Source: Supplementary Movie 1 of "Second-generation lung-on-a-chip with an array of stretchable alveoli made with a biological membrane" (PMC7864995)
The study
The authors build a lung-on-a-chip whose culture membrane is a thin film of collagen and elastin (CE membrane), dried onto an 18-µm-thin gold mesh with hexagonal pores about 260 µm across. Human primary lung alveolar epithelial cells, alone or with lung endothelial cells, are grown on it, and the membrane's physical properties and the cell layer are tested.

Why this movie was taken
It is part of the mechanical tests of the membrane, in which a cyclic negative pressure is applied to the chamber below it to imitate breathing. The supplement says human primary cells are on the membrane; it does not name the cell type. Single panel: the bright white honeycomb is taken to be the gold mesh and the dark hexagons the suspended membrane. Blue spots are probably Hoechst-stained nuclei, as in the paper's stainings, but this is not stated for the movie. The pressure used, frame interval and imaging mode are not given; the frames shown have no clock or scale bar.

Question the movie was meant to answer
What happens to the membrane, the cells and the mesh when pressure is applied, and how does this compare between hexagons?

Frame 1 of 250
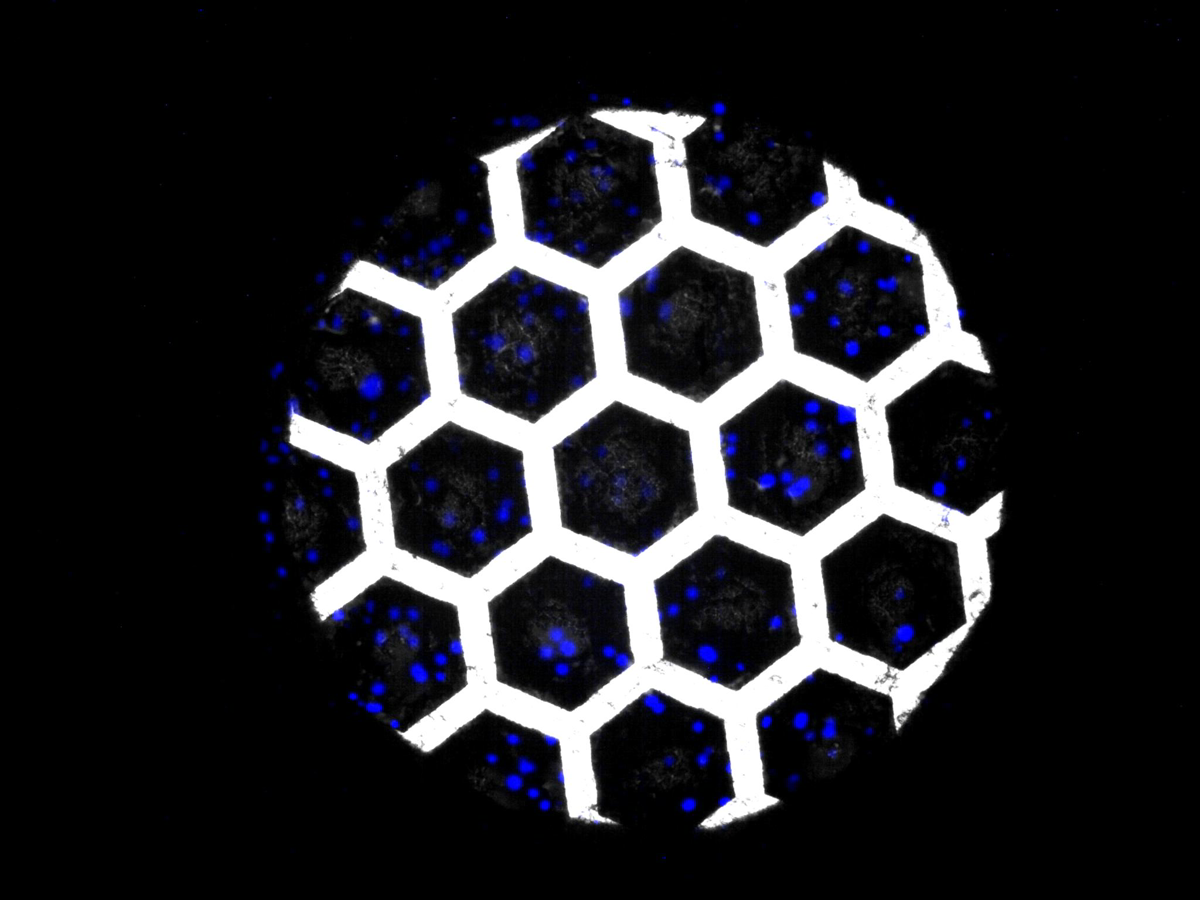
The system is a stripped-down alveolar wall: human primary cells attached to a thin collagen-elastin film, with a gold mesh dividing it into an array of alveolus-sized units. In the lung, epithelium and endothelium share a thin matrix that stretches with each breath; elastin supplies recoil, while collagen stiffens the wall and limits extension. Here, negative pressure below should bow each suspended film downward between the much stiffer mesh bars, and adherent cells should be strained through their adhesions to the matrix. The test is whether film and cells move together, recover, and do so alike in every hexagon.

At this moment the film spans the pores with no obvious tear, and it carries cells: nuclei, probably Hoechst-stained, lie scattered or in small clusters. Their number varies from a few, blurred, in one upper-central hexagon to about a dozen in others, so the load of cells is uneven. Cell borders are unlabelled, so confluence cannot be judged, and the bright mesh may hide nuclei on the bars. Faint fibrous texture, probably matrix or cell surface, shows mainly near hexagon centres; together with sharp and soft nuclei, this suggests that the film may already be slightly curved. One frame cannot tell rest from load.

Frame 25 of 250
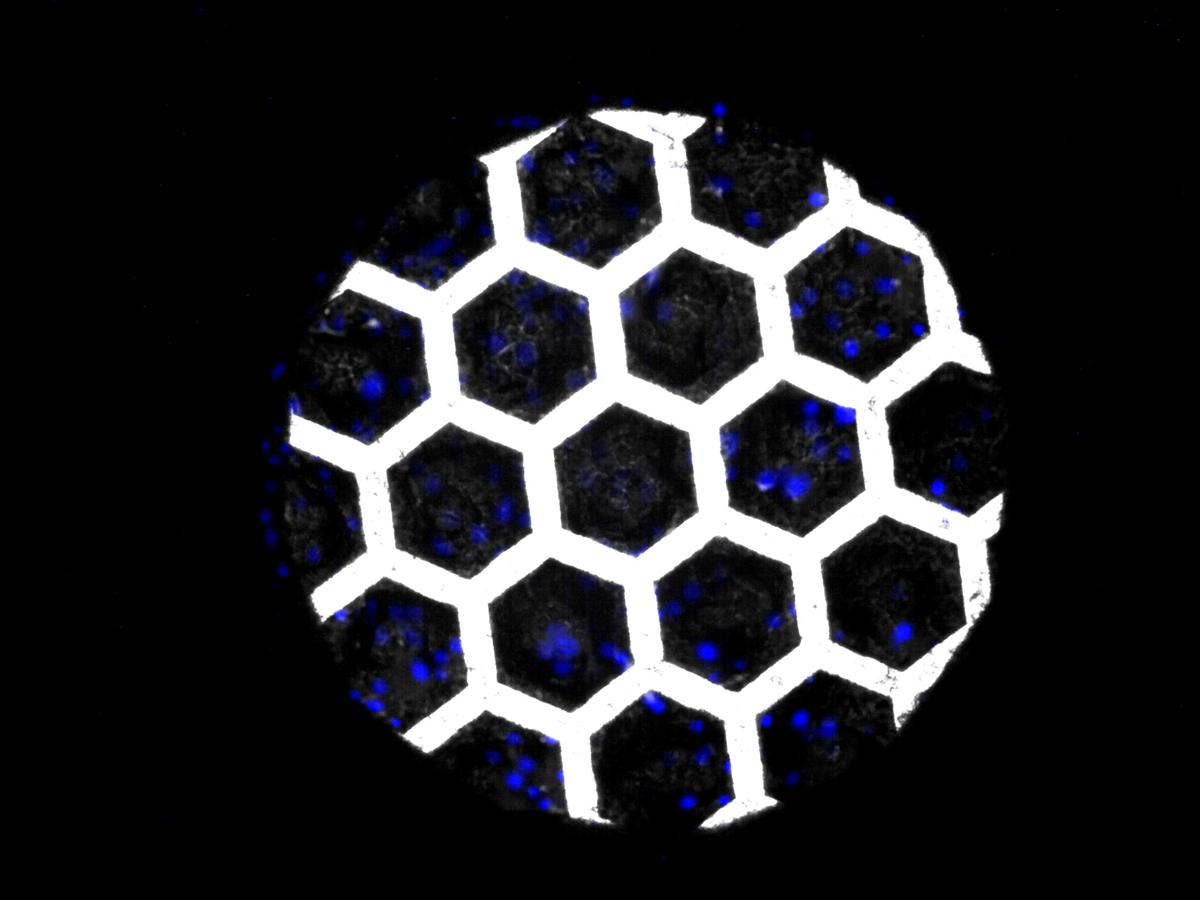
The suspended film first flattens, then probably begins a pressure stroke, carrying its cells both ways. Through frame 23 the matrix and cell-surface texture spreads from the pore centres to the bars in most pores, while nuclei steadily sharpen in place. The film therefore seems to be relaxing toward the plane of the mesh, probably after a load applied before the movie starts. In frames 24 and 25 this reverses: nuclei soften together in every pore, and the compact group in one lower hexagon merges into a single haze. Cells cannot migrate or detach in such concert this quickly, so the likely cause is the film bowing out of the focal plane. Negative pressure below predicts downward movement, but blur alone gives neither direction nor depth.

The texture still reaches the bars, so the two signals disagree for now about how far the film has moved. The mesh stays in place and acts as a rigid frame. Nuclei beside the bars keep more of their sharpness than those near mid-span, as expected for a film clamped at its edges, and no pore is clearly spared. The film shows no obvious tear; recovery from this stroke is not yet tested.

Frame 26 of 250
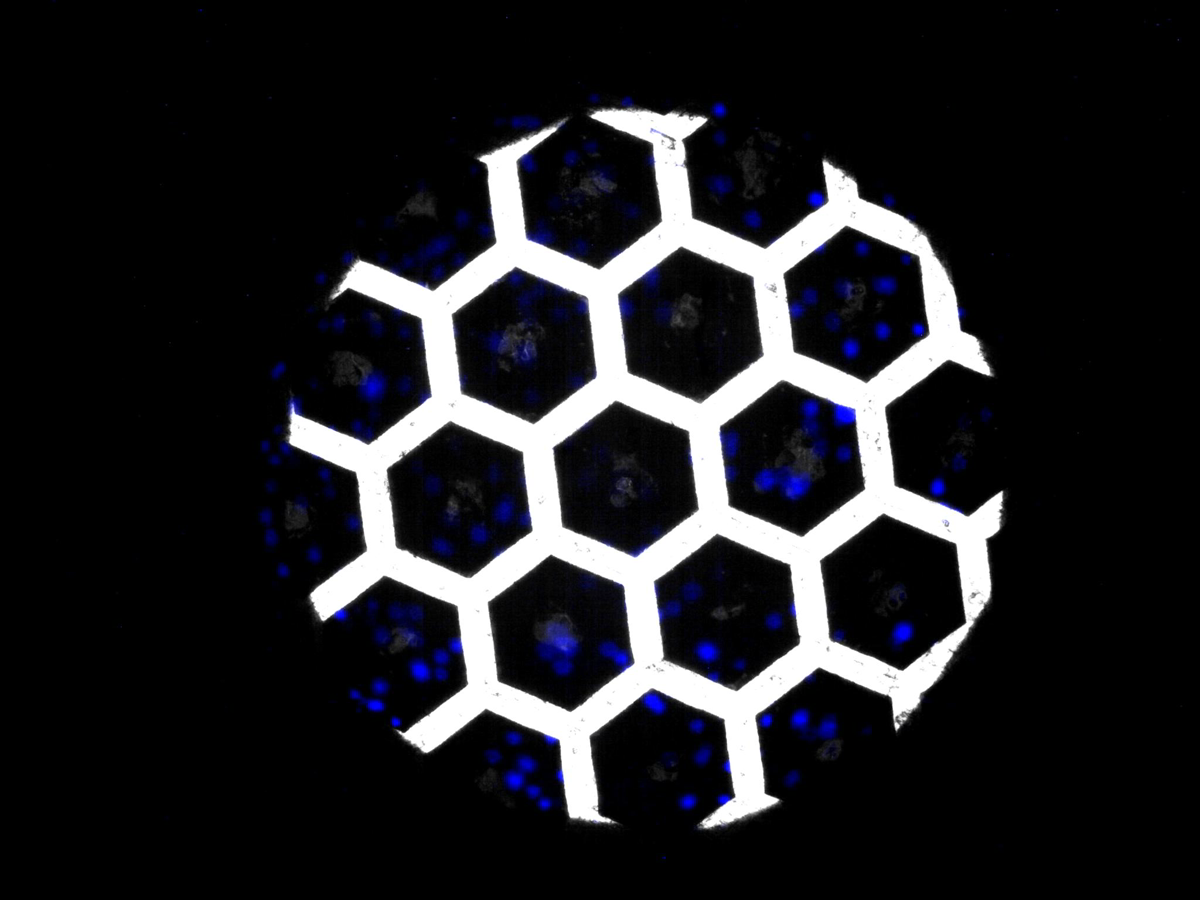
The film in every hexagon takes on a more domed shape within one frame, carrying its cells with it. Its faint surface texture, which just before reached the mesh bars, now survives only as an irregular patch near each hexagon's centre. If this contrast is reflected light, as seems likely, only the nearly level apex still returns it while the sloping flanks send it away. Nuclei on those flanks stay visible because fluorescence leaves in all directions; they keep their neighbours and positions and soften only slightly, so the cells have not detached. A change of focus or illumination could contribute, but it would not readily explain a central patch in each pore.

The pores respond together, as expected from one shared pressure against a stiff frame. Patch size varies, perhaps through unequal curvature or cell cover. Direction and strain cannot be read. Nuclei had already lost most of their sharpness by frame 25 and change little here, so nuclei and texture date the same stroke one or two frames apart, and the exact moment of deflection stays uncertain by that much.

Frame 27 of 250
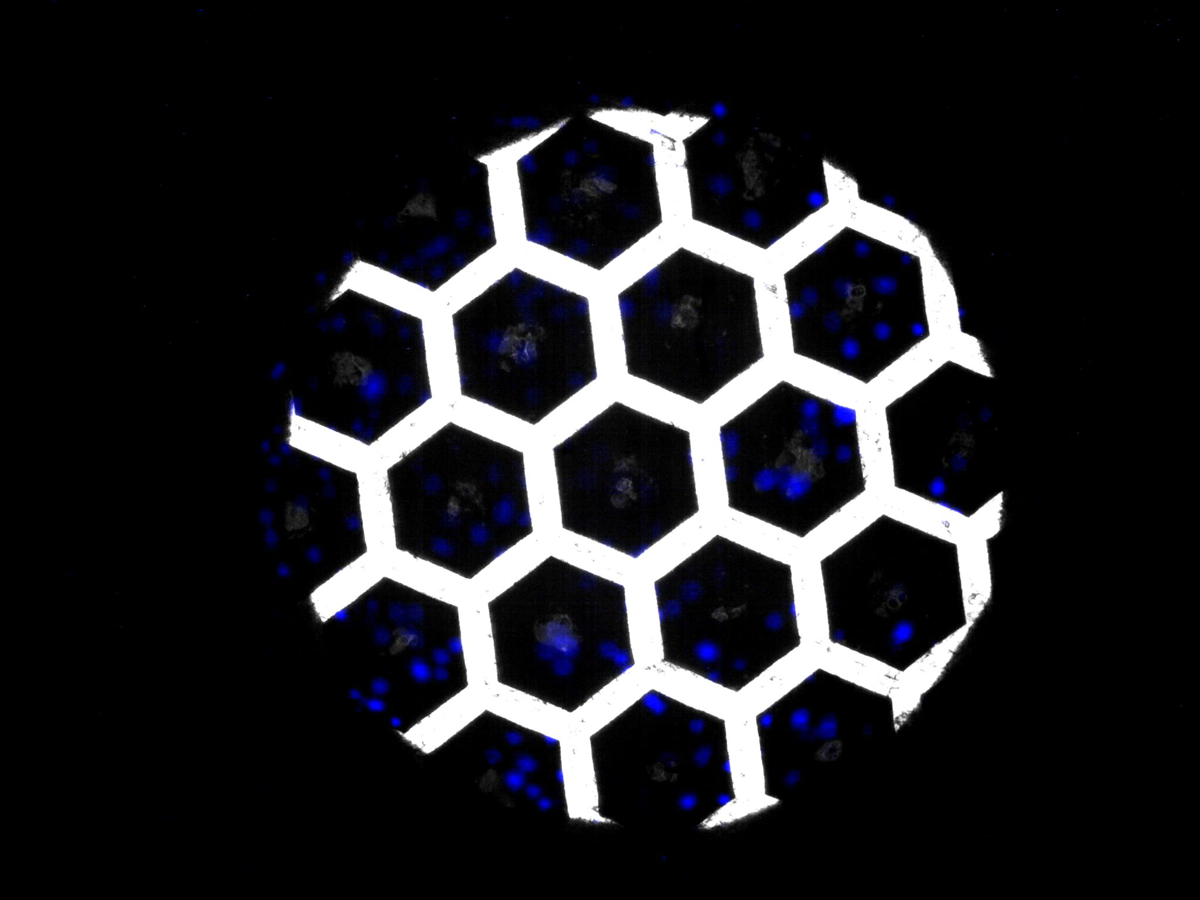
The film has finished its large step and now deforms only slightly, keeping its presumed domed shape: in every hexagon the central patch of faint texture keeps its place, and the nuclei keep their positions and spacing. The patches still shrink a little overall and the nuclei soften a trace further, so the film is probably still settling rather than at rest. A fast step followed by much slower change is what a thin film shows when pressure and its own tension come close to balance. The cells stay with it, with no visible detachment or tear.

Some patches look slightly crisper, with rounded outlines that may be cell borders or matrix folds, and a last trace of texture beside the bars in one lower hexagon has gone. One interval cannot separate slow creep of the matrix from pressure that is still rising, and recoil is still untested.

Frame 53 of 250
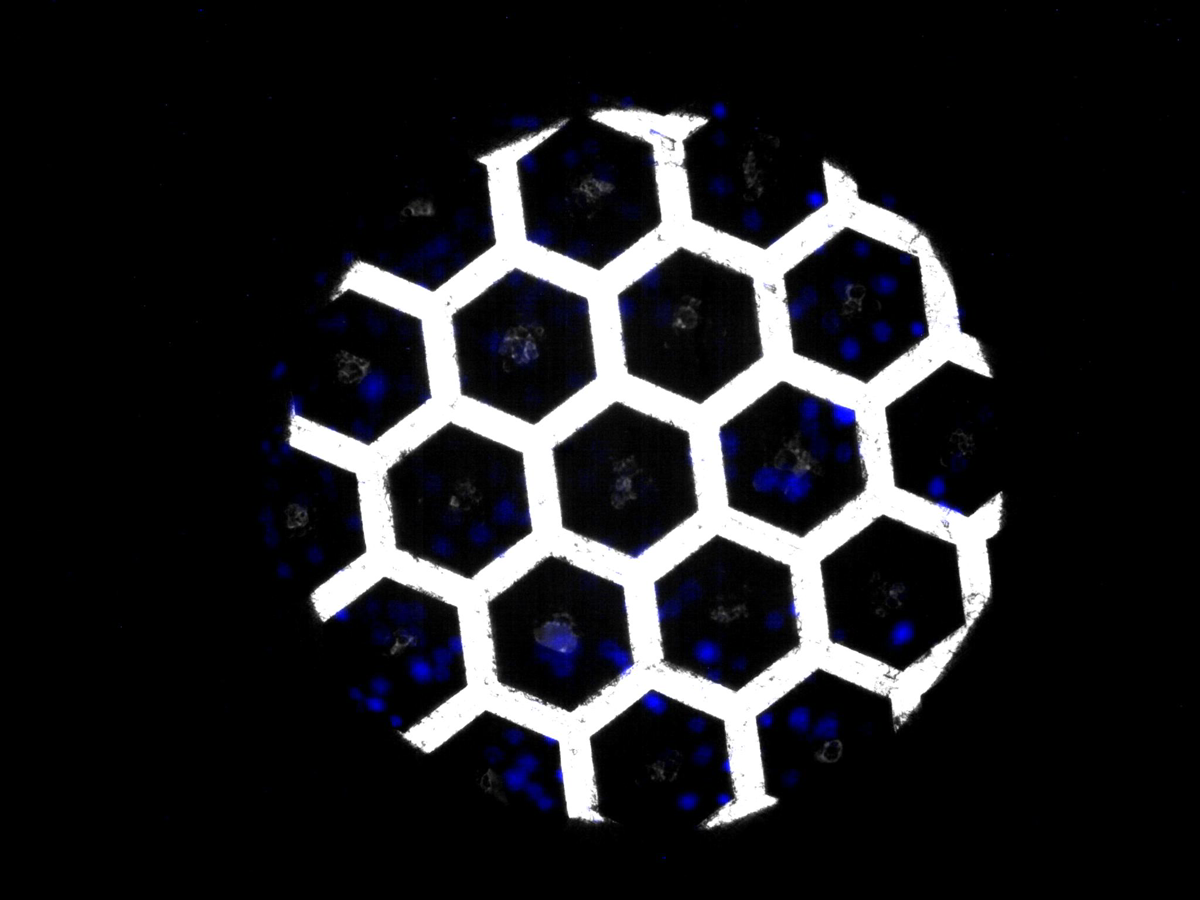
The film probably keeps bowing slowly after its fast step, and the cells ride with it. In most hexagons the central texture gradually contracts and thins into fine, rounded outlines, while many nuclei soften or dim without changing neighbours. A steepening dome fits: less of the apex lies level enough to reflect, and cells on the flanks sit farther from focus. The change decelerates: most is over by about frame 38, with only a faint further softening of the nuclei. The slow phase could be viscoelastic creep of the collagen-elastin network under steady load or a continuing rise in pressure; the frames cannot separate them.

Nuclei show no clear sideways spreading, but a view from above hides stretch along a slope, so cell strain is not excluded. There is no obvious tear, loss of cells or recoil. The mesh keeps its layout, though its edges roughen gradually until about frame 50, later than most of the change in the film, so slight sagging of the bars or focus drift may contribute. All hexagons follow the same trend, with unequal patch sizes.

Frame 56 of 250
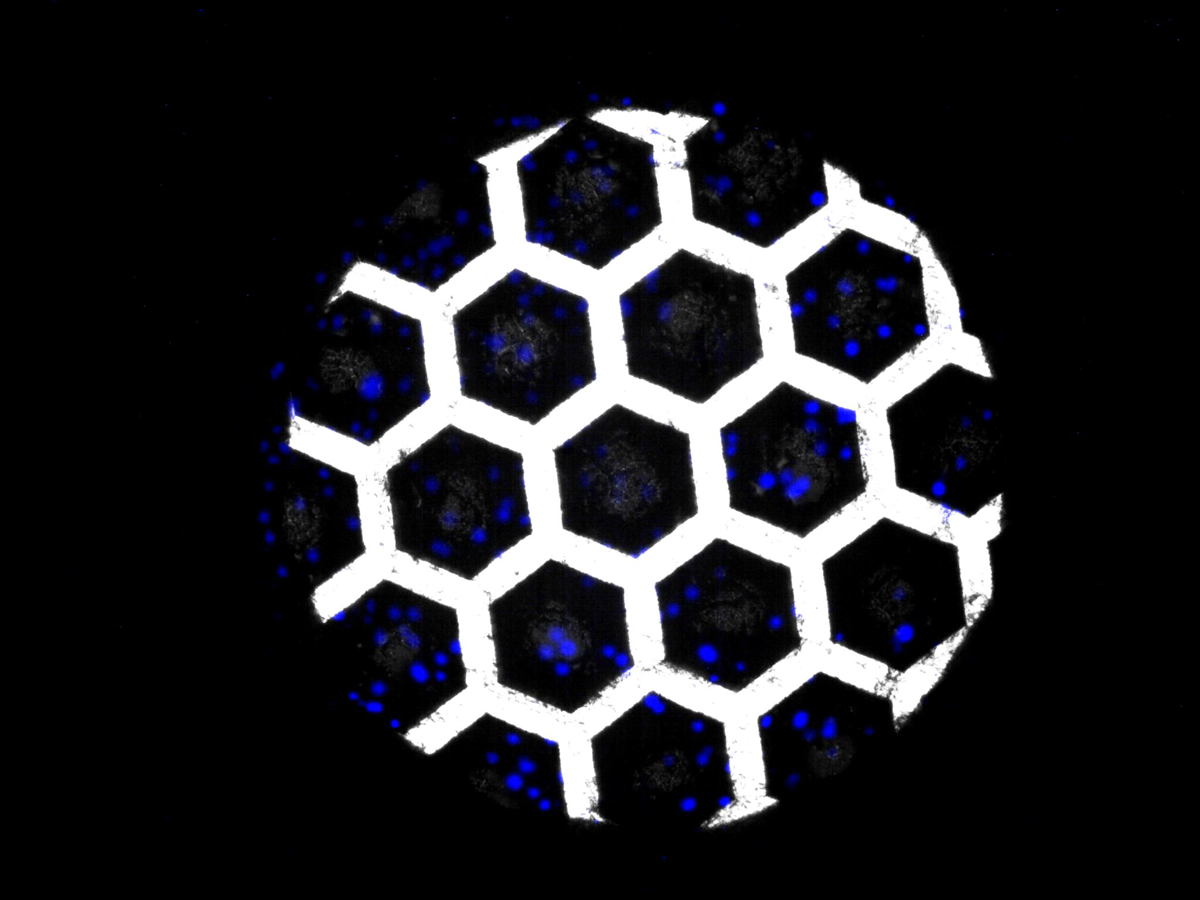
The film now recoils, probably because the negative pressure is easing, and it brings its cells back up with it. Nuclei regain focus over about two frames, those near the bars recovering more of their sharpness at first than those near the centre, as expected when a dome flattens toward its clamped edge. In one lower hexagon the central haze resolves again into several separate nuclei in their earlier arrangement, so the cells stayed attached through the load. The matrix texture then widens into a broad, fine web in nearly every pore; refocusing alone would not easily do this. Elastic tension in the collagen-elastin network probably drives the return, though the web still stops short of the bars, so recovery is partial.

Nuclei again change before the texture, here by two frames, much as in frames 24 to 26. The two signals may therefore be recorded out of step, and the moment of release is uncertain by about that much. Hexagons recoil together, unequally, without an obvious tear.

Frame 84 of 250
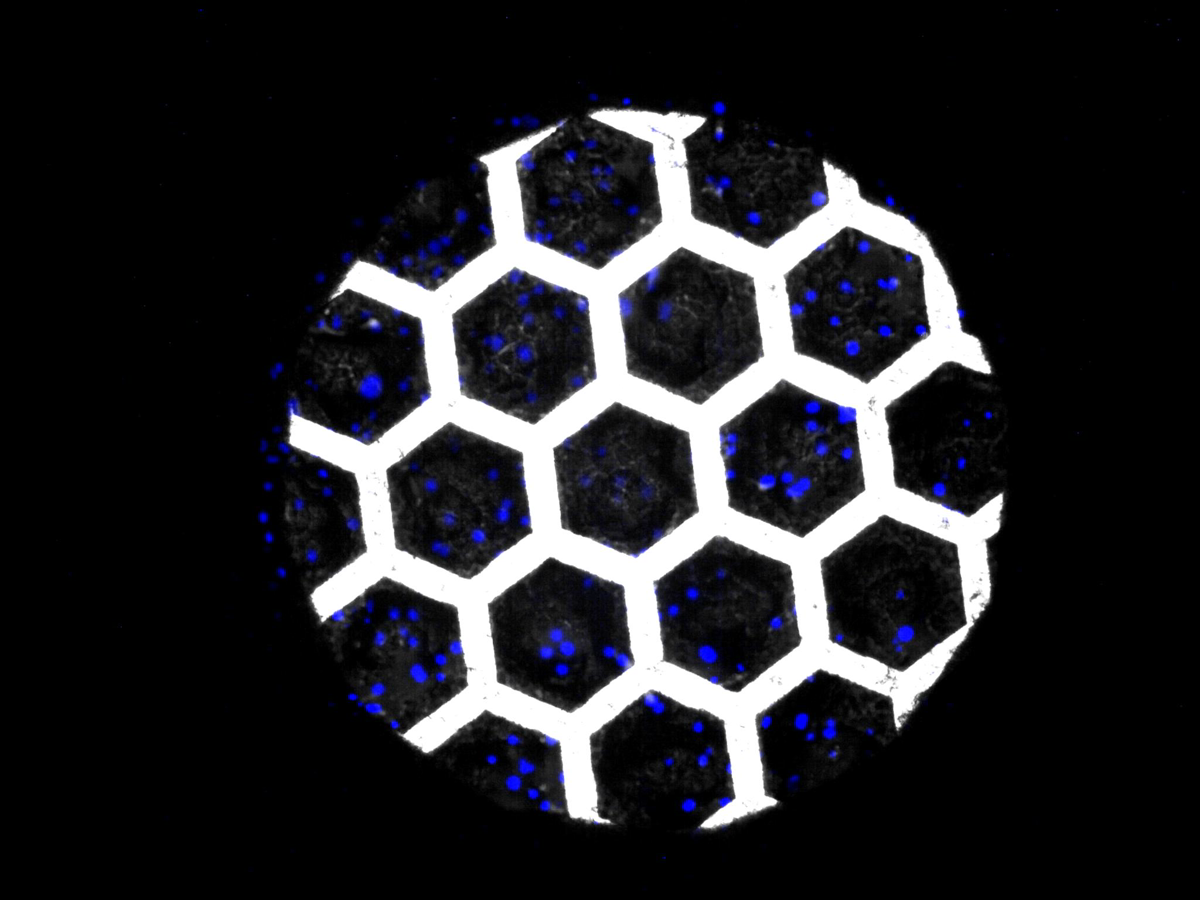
The film recoils through the whole interval and ends nearly flat, with its cells still attached. The matrix and cell-surface texture spreads outward from the centres, gaining about half of its return near the bars by frame 66 and most of it by about frame 76. The nuclei keep sharpening right up to frame 84 without levelling off, so the film is probably still creeping back. A fast first step followed by a long, slowing return fits elastic recoil damped by the hydrated network; in a model of the human alveolus, collagen carries the viscoelasticity and elastin acts as an ideal spring (PMC9294799). A gradual pressure release would look similar.

Nuclei sharpen without changing neighbours: the hazy cluster in one lower hexagon is now four separate nuclei. The load therefore caused no visible detachment or rearrangement, though cell viability and junctions are not reported here.

The rough mesh edges clear by about frame 61, as the film unloads. That favours a small load-linked sag of the bars over random focus drift. One left-hand pore keeps a dark band with a bright streak beside it, probably a fold that was there before the load, and a large, blunt nuclear signal, perhaps overlapping nuclei. No obvious tear has appeared.

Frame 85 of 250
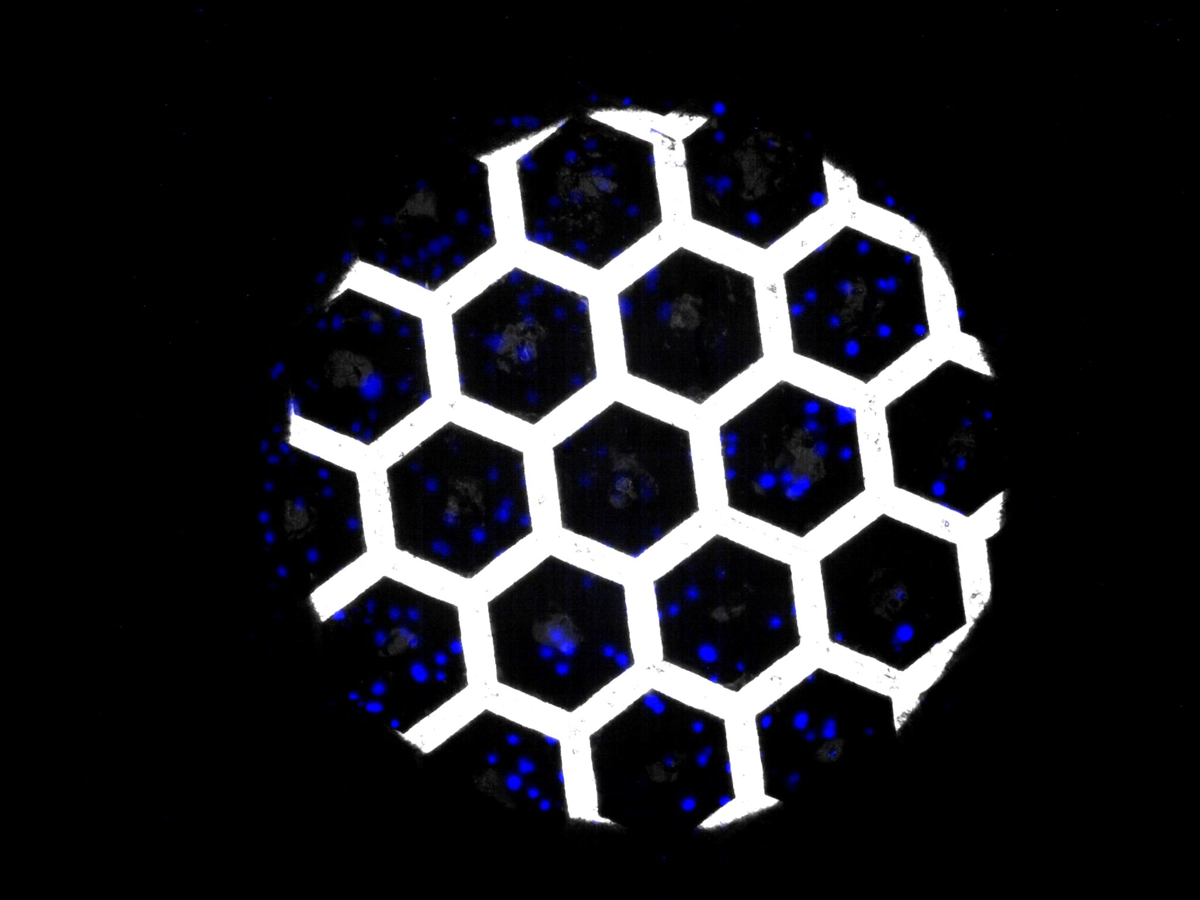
The film enters a second load stroke: within one frame every hexagon changes from nearly flat to probably domed, taking its cells with it. As at frame 26, matrix and cell-surface texture that reached the bars survives only as an irregular patch near each centre, where the apex lies level. The same abrupt response, about 59 frames after the first, points to cyclic pressure applied in quick steps, with the collagen-elastin network still able to deform after one full cycle.

Nuclei keep their neighbours but soften, most clearly toward pore centres; in the lower hexagon with four separate nuclei, the upper ones blur into haze while those beside the bars stay clearer. That fits the greatest displacement at mid-span and cells still attached. Here nuclei and texture change in the same interval, which weakens the fixed recording lag I proposed at frame 56. Patch sizes again differ between pores, and no obvious tear appears; direction and strain remain unmeasured.

